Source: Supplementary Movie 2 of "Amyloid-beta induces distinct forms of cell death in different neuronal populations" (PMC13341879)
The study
The authors built fly strains whose neurons make human amyloid-beta 42 (hAβ42), a peptide linked to Alzheimer's disease, fused to a secretion signal (PENK) so that it is released. They examine the nervous system and the behaviour of these animals.

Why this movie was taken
It is part of the larval crawling tests, giving a close view of body movements. Left panel, white frame, "No Aβ": a control second-instar larva with the same construct (PENK and the red protein mKate2) but no Aβ. Right panel, pink frame, "Secreted hAβ42": a second-instar larva releasing hAβ42 from neurons. Both use the neuronal nSyb driver. No fluorescence is shown. Larvae run (move forward fairly straight) or turn (change direction); a head cast is a side-to-side sweep of the front of the body, regarded as part of choosing a direction. Played in real time; no clock or scale bar is visible in the frames supplied.

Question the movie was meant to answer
How do the runs, head casts and turns of a larva releasing hAβ42 compare with those of a control larva?

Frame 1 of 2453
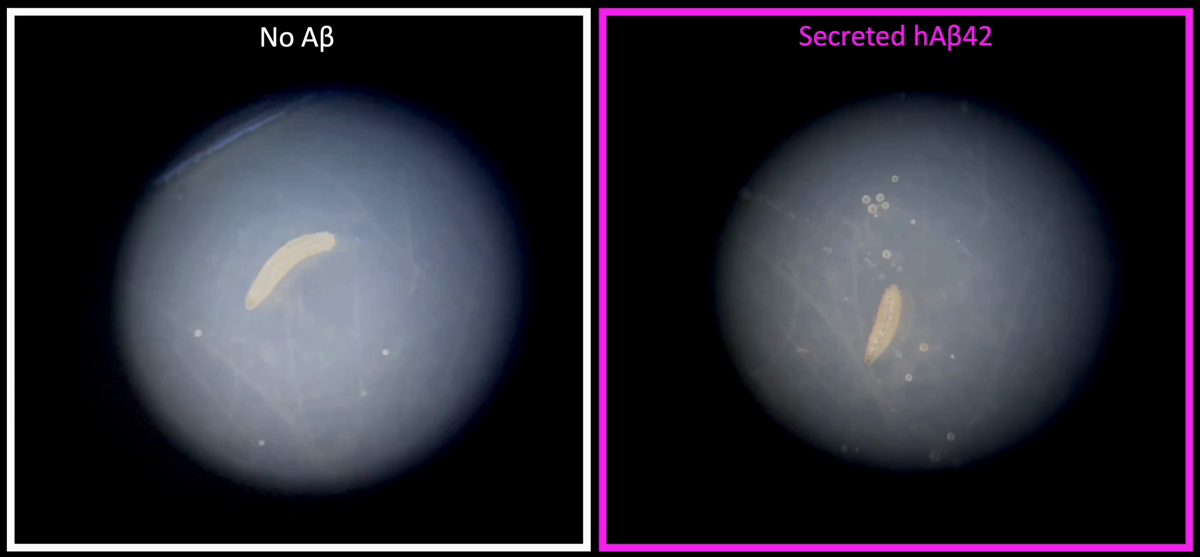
A Drosophila larva crawls by passing waves of muscle contraction along its segmented body wall. In other work, motor neurons and interneurons repeated in each segment of the ventral nerve cord generate these waves, usually from tail to head in a forward run, while stretch-sensing neurons help each segment hand over to the next. Contracting the front segments more on one side bends the head into a cast, and the larva then runs on, often along a new heading. The brain and sensory neurons bias when it stops and which way it goes.

Here nSyb drives expression in essentially all neurons, so hAβ42 released in the right-hand larva could reach circuits for rhythm, steering or neuromuscular transmission. The control makes the PENK–mKate2 construct without Aβ, so a difference would point to the peptide rather than the carrier, although one animal per genotype can only illustrate it.

At this moment the control larva holds its whole body in a smooth one-sided arc, as in a turn or curved run. The hAβ42 larva is nearly straight and looks shorter, which could reflect contraction, smaller size or different magnification. A single frame cannot show whether either animal is moving.

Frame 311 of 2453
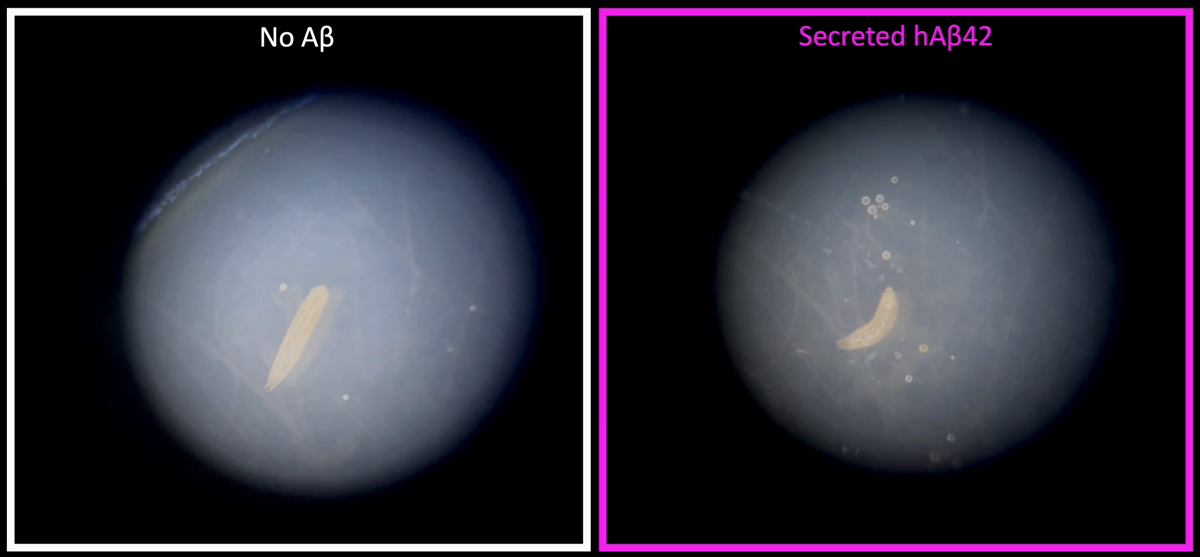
The control larva is running: its narrow head end leads and, measured against specks on the substrate (the dish itself shifts in view), it advances a little over one body length. Its opening arc straightens as the rear follows the front onto the new heading, so that posture was the end of a turn or a curved path. Six forward waves drive this progress. About every 50 frames the tail is drawn up by nearly 0.2 body length, and the head reaches forward roughly 30 frames later, as expected of contraction running from tail to head.

The hAβ42 larva bends without travelling. Its front first stretches ahead by about 0.1 body length, then draws back and swings to one side while the tail stays beside the same marks. The front reaches about 70 degrees from the rear, folding the body into a C, then partly opens and reaches out sideways. This fits a prolonged head cast or an incomplete turn, with stronger contraction along the inner side. Its body wall muscles can therefore still shorten well, which argues against outright paralysis. The angle alone is not abnormal: first head sweeps of healthy second-instar larvae averaged 53–60 degrees in temperature tests (PMC3156121), though bend may be measured differently there. One long episode cannot implicate the peptide.

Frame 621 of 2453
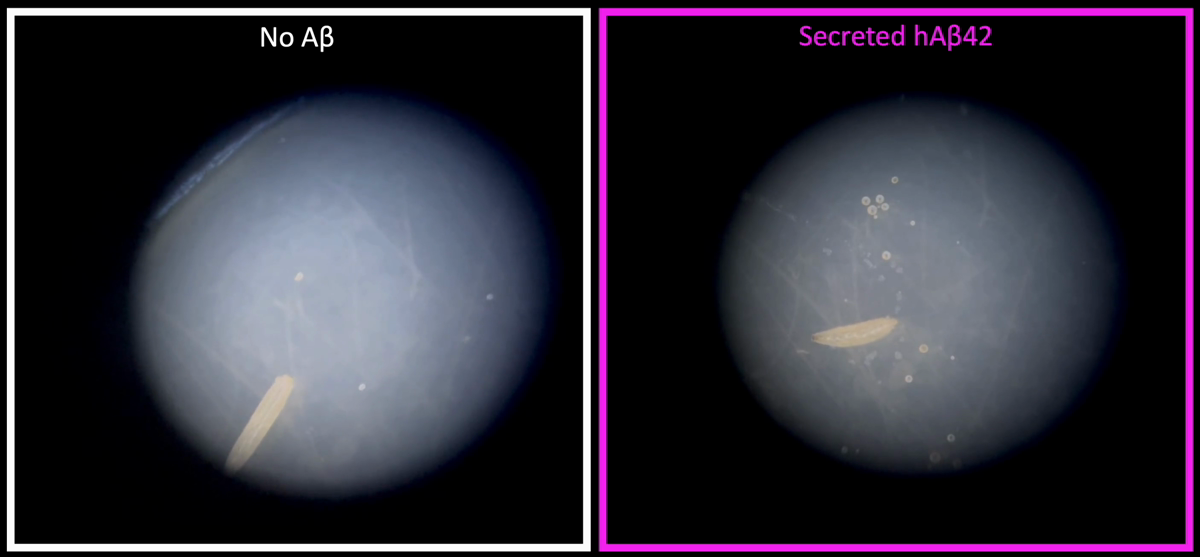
The control larva keeps running. Relative to specks on the dish, it advances about 0.9 body length along an almost unchanged heading, with no obvious head cast. Its body alternates between longer and shorter in about five stretch-and-contract cycles, each drawing the tail up by nearly 0.2 body length. Its straightness means both sides of the body wall contract about equally in each wave.

The hAβ42 larva comes out of its bend. It partly straightens, its front bends again to the same side (about 33 degrees), and the rear swings into line behind it until the body is nearly straight, rotating its axis by some 30–40 degrees. Its tail is drawn up in two slow pulls, the first mixed with the straightening and each followed by forward movement farther up the body. In other larvae, too, forward waves bring the rear into line after a cast (PMC3156121). So steering is handed over to forward movement, but slowly: the head advances only about a third of a body length, and the clearer pull takes about 50 frames against roughly 20 in the control. Secreted hAβ42 may slow the segmental rhythm or prolong reorientation, but an unhealthy or less vigorous animal could look similar.

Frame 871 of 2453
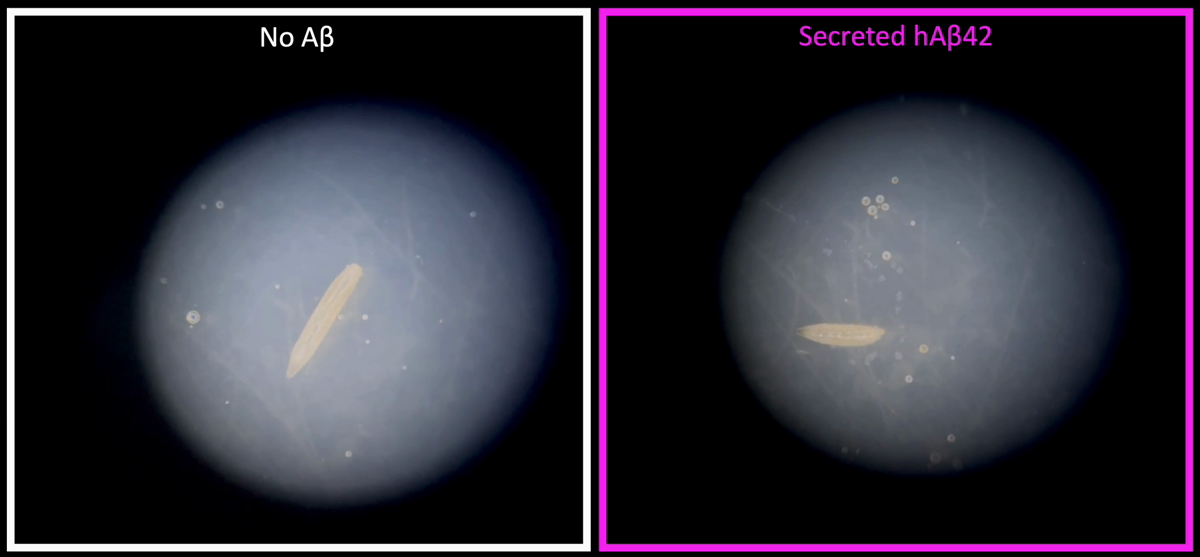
The control larva is still in an unbroken run. Three times its tail is drawn up while the head holds its place, and after each pull the head extends again while the tail stays beside the same specks. This is what segmental contraction travelling tail to head should produce. It gains roughly 0.7 body length with no head cast.

The hAβ42 larva finishes its turn, swinging its rear a little further until its gently curved body is straight. Its head creeps forward, then its tail follows in one pull and the segments ahead of it begin to move, for about 0.15 body length in total, a little less than a single control step. Forward coordination therefore seems preserved, but the step itself is stretched in time: the pull of the rear takes about 60 frames against about 20 in the control. Fewer steps alone would not produce that. No new cast appears. Persistence beyond the turn makes a brief post-turn pause less likely, and scaling to body length argues against size alone. A slowed motor rhythm, slow muscle shortening, a cooler dish or an unhealthy individual could each explain it.

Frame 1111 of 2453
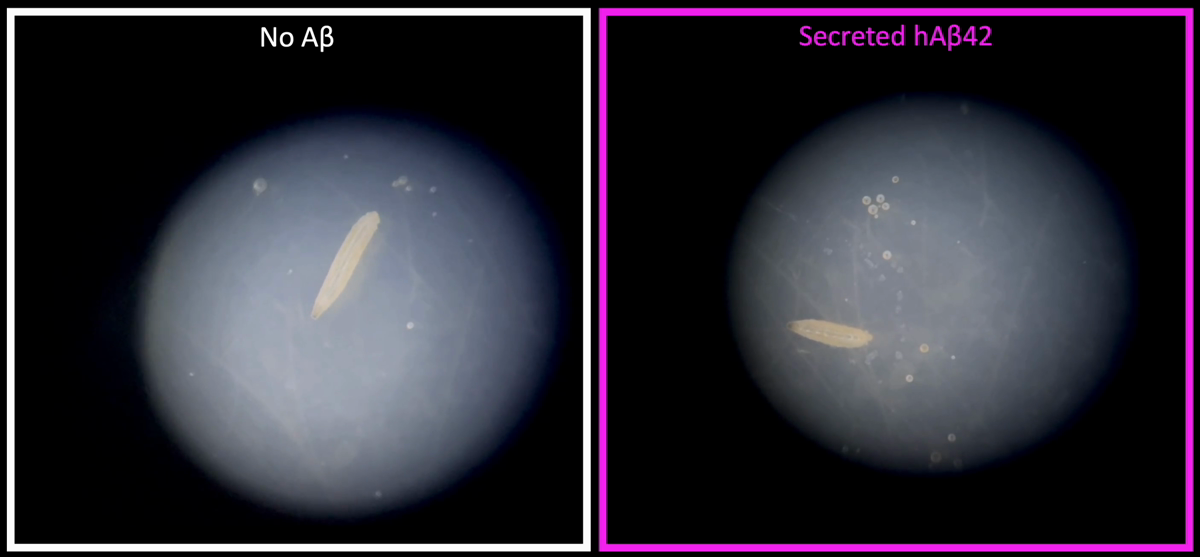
The control larva continues its run, advancing about 0.75 body length along the same heading without a head cast. It completes three steps and is drawing up its tail for a fourth at the end. Each time the head reaches ahead while the tail barely moves, then the tail catches up by roughly 0.2 body length. The specks show this progress, since the dish itself shifts.

The hAβ42 larva takes one step. Its rear is drawn up over about 50 frames, and the forward movement then passes up the body, reaching the front segments only some 80–90 frames after the tail moved; in the control this takes about 30–35. The net gain is about 0.14 body length, and the axis rotates by roughly 10 degrees, a small steering adjustment rather than a clear cast.

This step is only somewhat shorter than the control's, but its contraction is about three times slower. The tail-to-head order is therefore intact while both the interval between waves and the wave itself are lengthened. In other work, healthy larvae that crawl slowly mainly lengthen the pause between waves (PMC10409504), so infrequent wave initiation or low arousal alone fits less well than slowed circuits or slow muscle output. A cooler dish remains possible.

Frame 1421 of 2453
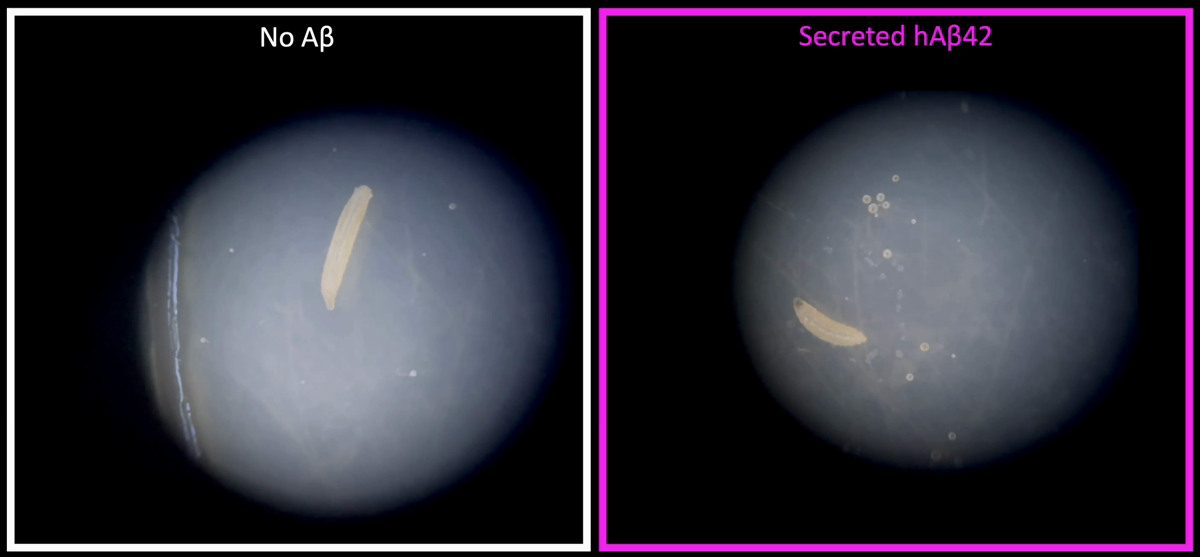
The hAβ42 larva interrupts its slow progress to reorient. It gains about 0.1 body length and its rear starts a new pull, but this wave does not carry through: the front draws back, and the tail slips back by about 0.05 body length. The narrow head end then hooks to one side, swings across to the other and stays there, so this is a two-sided head cast. It is probably driven by a switch in which side of the front segments contracts more strongly. The second bend spreads back until most of the body forms a smooth arc of about 40 degrees, toward the side of its earlier turn. Healthy larvae also sometimes sweep both ways before choosing (PMC3156121). Near the end the rear begins to be drawn up again, so a turn is starting.

The control larva also changes direction, by about 10–15 degrees, but without stopping. It curves gently through four or five further steps while its head and tail both advance roughly 0.9 body length, so slight left-right asymmetry is probably layered onto continuing peristalsis.

The hAβ42 larva's head crosses sides within about 40 frames, which argues against general muscle weakness. Its forward waves are the slow element. Different sensory cues could also explain its stop-and-cast pattern.

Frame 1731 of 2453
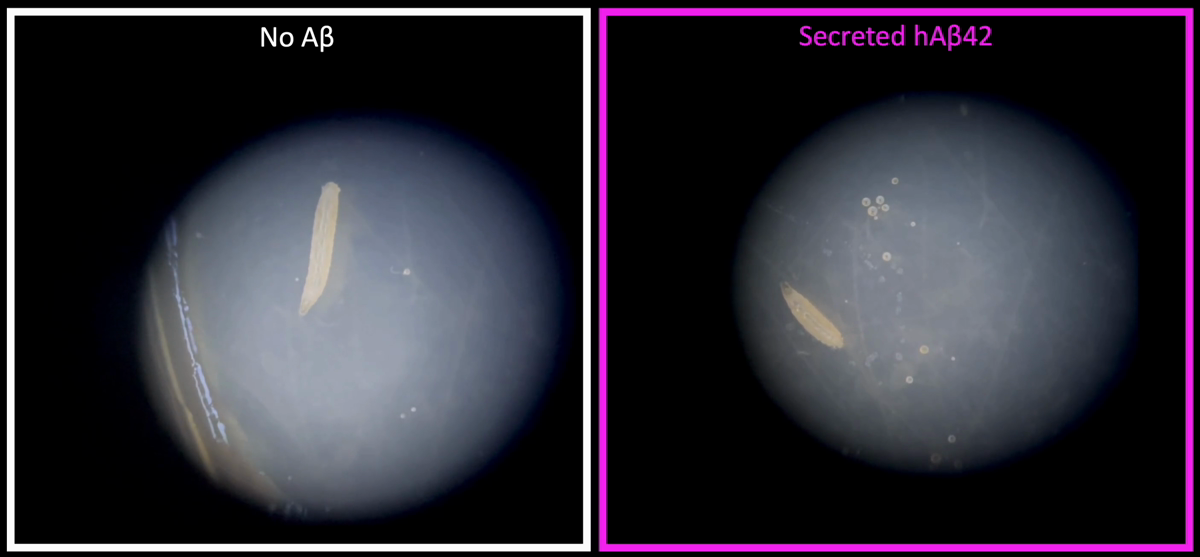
The hAβ42 larva completes the turn begun by its head cast. Its arc straightens as the rear swings into line behind the leading end, rotating the body axis by about 20–25 degrees, and it then creeps along the new heading. Two slow waves carry it. The tail is drawn up near the start of the interval and again about 235 frames later, and each time the movement passes forward along the body, for a total gain of roughly 0.24 body length. The cast therefore does hand over to forward waves, so choosing a direction and restarting locomotion are still linked, but the run that follows is slow.

The control larva advances about 0.9 body length against the substrate specks in four steps. Near the end its run pauses: the tail stops being drawn up while the front reaches out and bends about 15 degrees to one side, the start of a small head cast.

The hAβ42 larva makes half as many steps, each smaller and each about three times longer, which together give a roughly fourfold gap. Its waves return at a slow, fairly even spacing, which favours a slowed rhythm over a rhythm that often fails to start. Slow muscle output or a cooler dish remains possible.

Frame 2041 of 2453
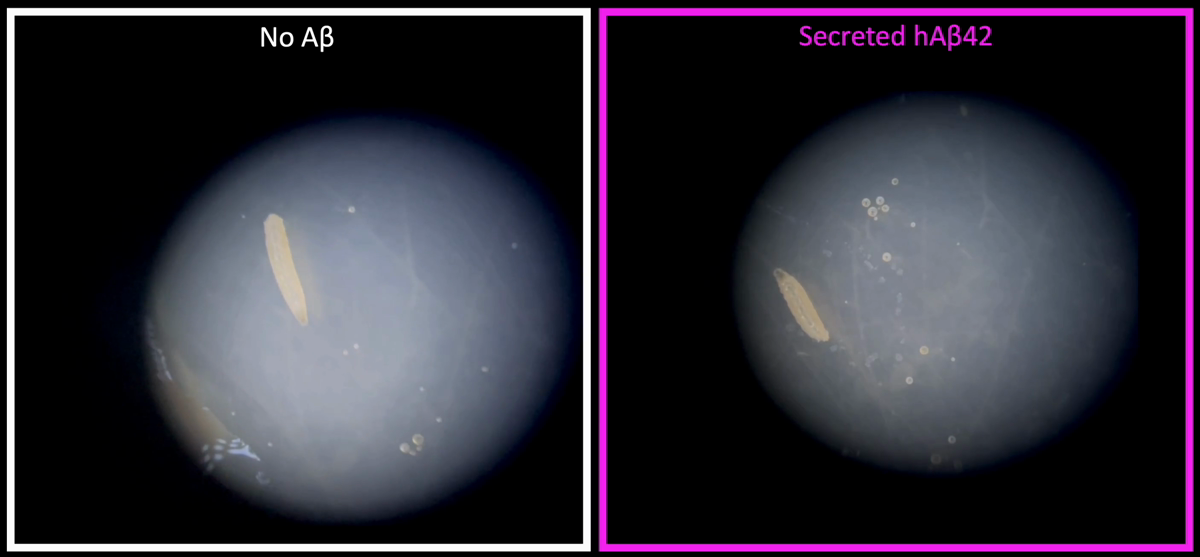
The control larva reorients briefly and returns to running. With its tail beside the same specks, its front draws back slightly and swings from the side it was bent toward to the opposite side, reaching about 30 degrees, the second half of a small two-sided head cast. The rear then follows, rotating the body axis by roughly 28 degrees over four steps. It gains about 0.75 body length. The tail holds still for little more than 100 frames, less than two of its normal step intervals, so left-right selection and forward waves exchange control quickly.

The hAβ42 larva manages one step of roughly 0.2 body length, with no clear head cast. Its head creeps forward, and its rear is drawn up and slightly sideways (a turn of about 10 degrees) in a pull lasting about 55 frames. The movement then passes toward the head, after which the larva almost stops. Casting cannot explain this slow travel, because here the control larva casts and still goes farther. The step is nearly full size but slow from start to finish, so a slowed rhythm or slow muscle output fits better than a shortage of commands to start waves. A cooler dish or poor health could also produce it.

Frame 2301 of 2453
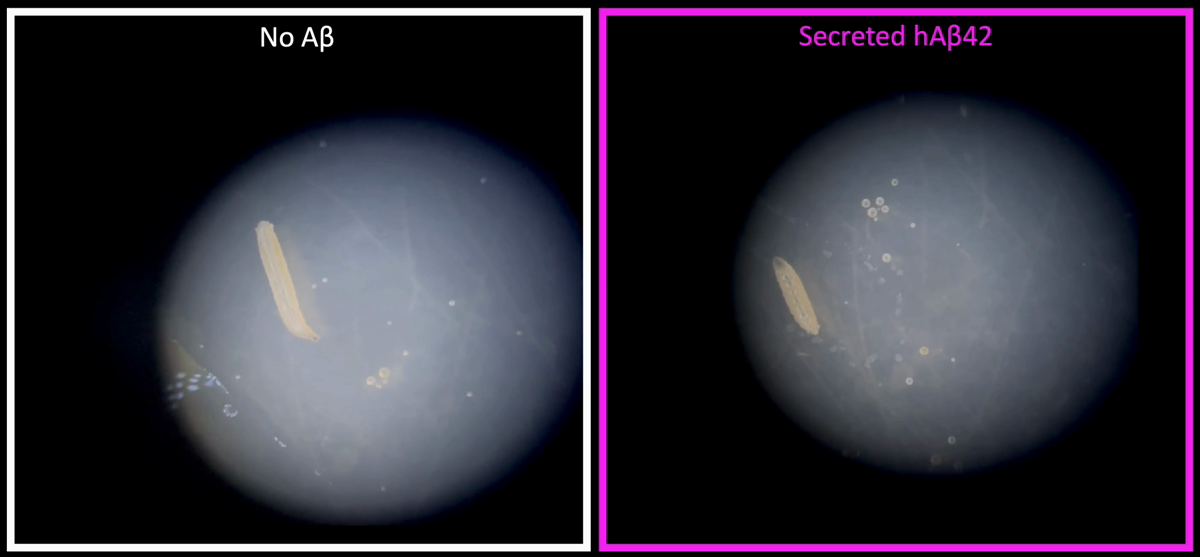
The control larva runs through three peristaltic steps, then begins choosing a direction. Against the substrate specks, its head reaches ahead while the tail moves little, and the tail then catches up, gaining about 0.7 body length. Near the end its front leans about 10 degrees to one side, then swings about 20 degrees to the other while the tail stays put. This is a small head cast, probably driven by a switch in which side of the front segments contracts more strongly. Whether the rear will follow is not yet visible.

The hAβ42 larva manages one step of about 0.14 body length, rotating its axis by under 10 degrees without a clear cast. Its rear is drawn up over about 60 frames, the movement creeps forward along the body over roughly another 100, and meanwhile the tail nearly stalls before the head reaches out again at the end. The head tip draws back slightly, by about 0.03 body length, after the pull. The control's head also gives back a little when its tail is drawn up, so this is weak evidence for poor mouth-hook anchorage. The long crossing time again places the slowness within each wave as well as between waves.

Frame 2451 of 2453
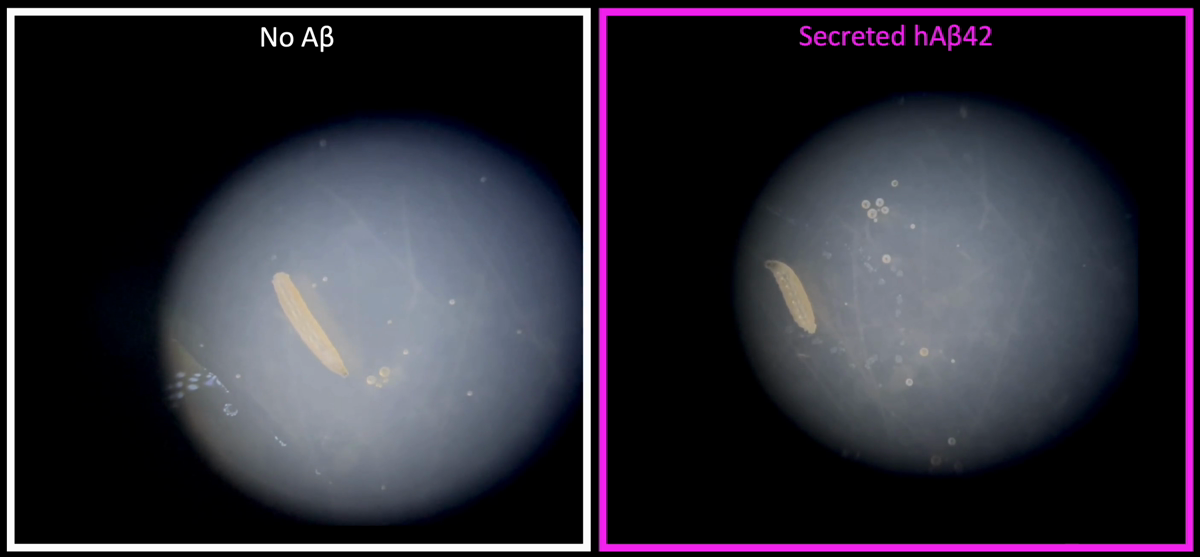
The control larva turns its small head cast into a new run. Against the substrate specks, its tail is drawn up while the head holds, the head reaches ahead, and the cycle repeats, carrying the animal about 0.4 body length in two steps. Its axis rotates by roughly 10 degrees as the rear follows the head, so the cast did set a slight turn, with forward waves resuming promptly.

The hAβ42 larva stretches its head forward by about 0.1 body length, and its tail follows by slightly less. This step is not completed: the front draws back, the tail slips back by some of its gain, and the narrow head end hooks to one side, opposite to its earlier turns. A head cast is beginning, whose outcome the movie does not show. As in its previous cast, steering starts as a forward wave breaks off.

Across the movie, the hAβ42 larva can bend, turn and step in the right order. Its waves keep coming at about 225-frame spacing, against about 65 in the control, and each is itself about three times slower. Secreted hAβ42 may therefore slow the circuits that time and pass on forward waves, or slow their output to muscle, more than it prevents waves from starting. These two animals cannot exclude differences in temperature, health or age.

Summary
Larvae run by passing contraction waves along the segmented body wall, driven by motor circuits in the ventral nerve cord. They steer by contracting one side of the front segments more. No clock is visible, so times are frame numbers.

The control larva leaves a curve and runs almost continuously, gaining about two body lengths by frame 621 and roughly seven in total. It takes about 35 steps, one every 65 frames or so, each drawing the tail up by about 0.2 body length. It steers while moving (1111–1421), and its small head casts (around 1700–1800 and 2240–2330) lead promptly back into running.

The hAβ42 larva bends into a C with its tail in place (by 311), completes that turn by 871, and then creeps. It casts to one side and then the other and turns again (1240–1731), and starts another cast at about 2420. Its total gain is only about one to one and a half body lengths. It still makes tail-to-head waves, about one every 225 frames, each gaining about 0.14 body length. Each wave is itself slow: the rear is drawn up over about 50–60 frames instead of 20, and the movement takes some 80–90 frames to reach the front instead of 30–35. Two waves break off, with the tail slipping back slightly, just as a head cast begins (around 1240–1290 and 2400–2450). Bending, turning and wave order survive, but the forward rhythm is slowed about threefold.

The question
The movie answers this partly. The control's runs are long and nearly unbroken (1–1670), and its casts are small (about 20–30 degrees), brief and followed by quick resumption. The hAβ42 larva's runs are slow, with roughly one or two steps per interval against three to six. Its first two casts bend the body more (about 70 and 40 degrees), but such angles also occur in healthy larvae (PMC3156121), and its turns are completed. What differs most after a cast is the slow stepping that follows. The difference in runs is clear. The difference in casts is weaker, because only two or three occur per animal. With one animal per genotype, the movie illustrates a difference but cannot show that hAβ42 causes it or establish cast and turn rates.

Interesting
1. The hAβ42 larva's turns add up in one direction, about 75 degrees from frame 621 to 2451 within little more than one body length. This could mean left-right imbalance, or simply that turning continues while running is slow. A bias is doubtful, because its head also sweeps the other way (about 1286–1311 and 2430–2451) and the control also drifts one way, by about 80 degrees over seven body lengths. Turn handedness could be scored in many larvae on uniform agar.

2. Its steps are about 30 percent smaller in body lengths, but the main loss is time: the interval between waves and the wave itself are both lengthened about threefold. Healthy larvae that crawl slowly mainly lengthen the pause between waves (PMC10409504), so this pattern points away from low arousal or infrequent wave initiation alone and toward slowed intersegmental circuits, slow neuromuscular output, or a cooler animal. Confidence is moderate for the pattern and low for the cause. Calcium imaging of isolated nerve cords could test whether motor neuron waves are slow without muscle or sensory input, and temperature-matched neuromuscular recordings could test the output side.

3. It looks about 30 percent shorter than the control, though the fields of view are similar in size. In the companion 20-minute dish movie, an hAβ42 larva is only about 10 percent shorter than its control, a rough estimate from animals that may be different. Delayed growth or poor feeding could contribute to slowness, but matched magnification is unconfirmed, so confidence is low. Calibrated length, mouth-hook staging, food intake and size-matched controls would test this.

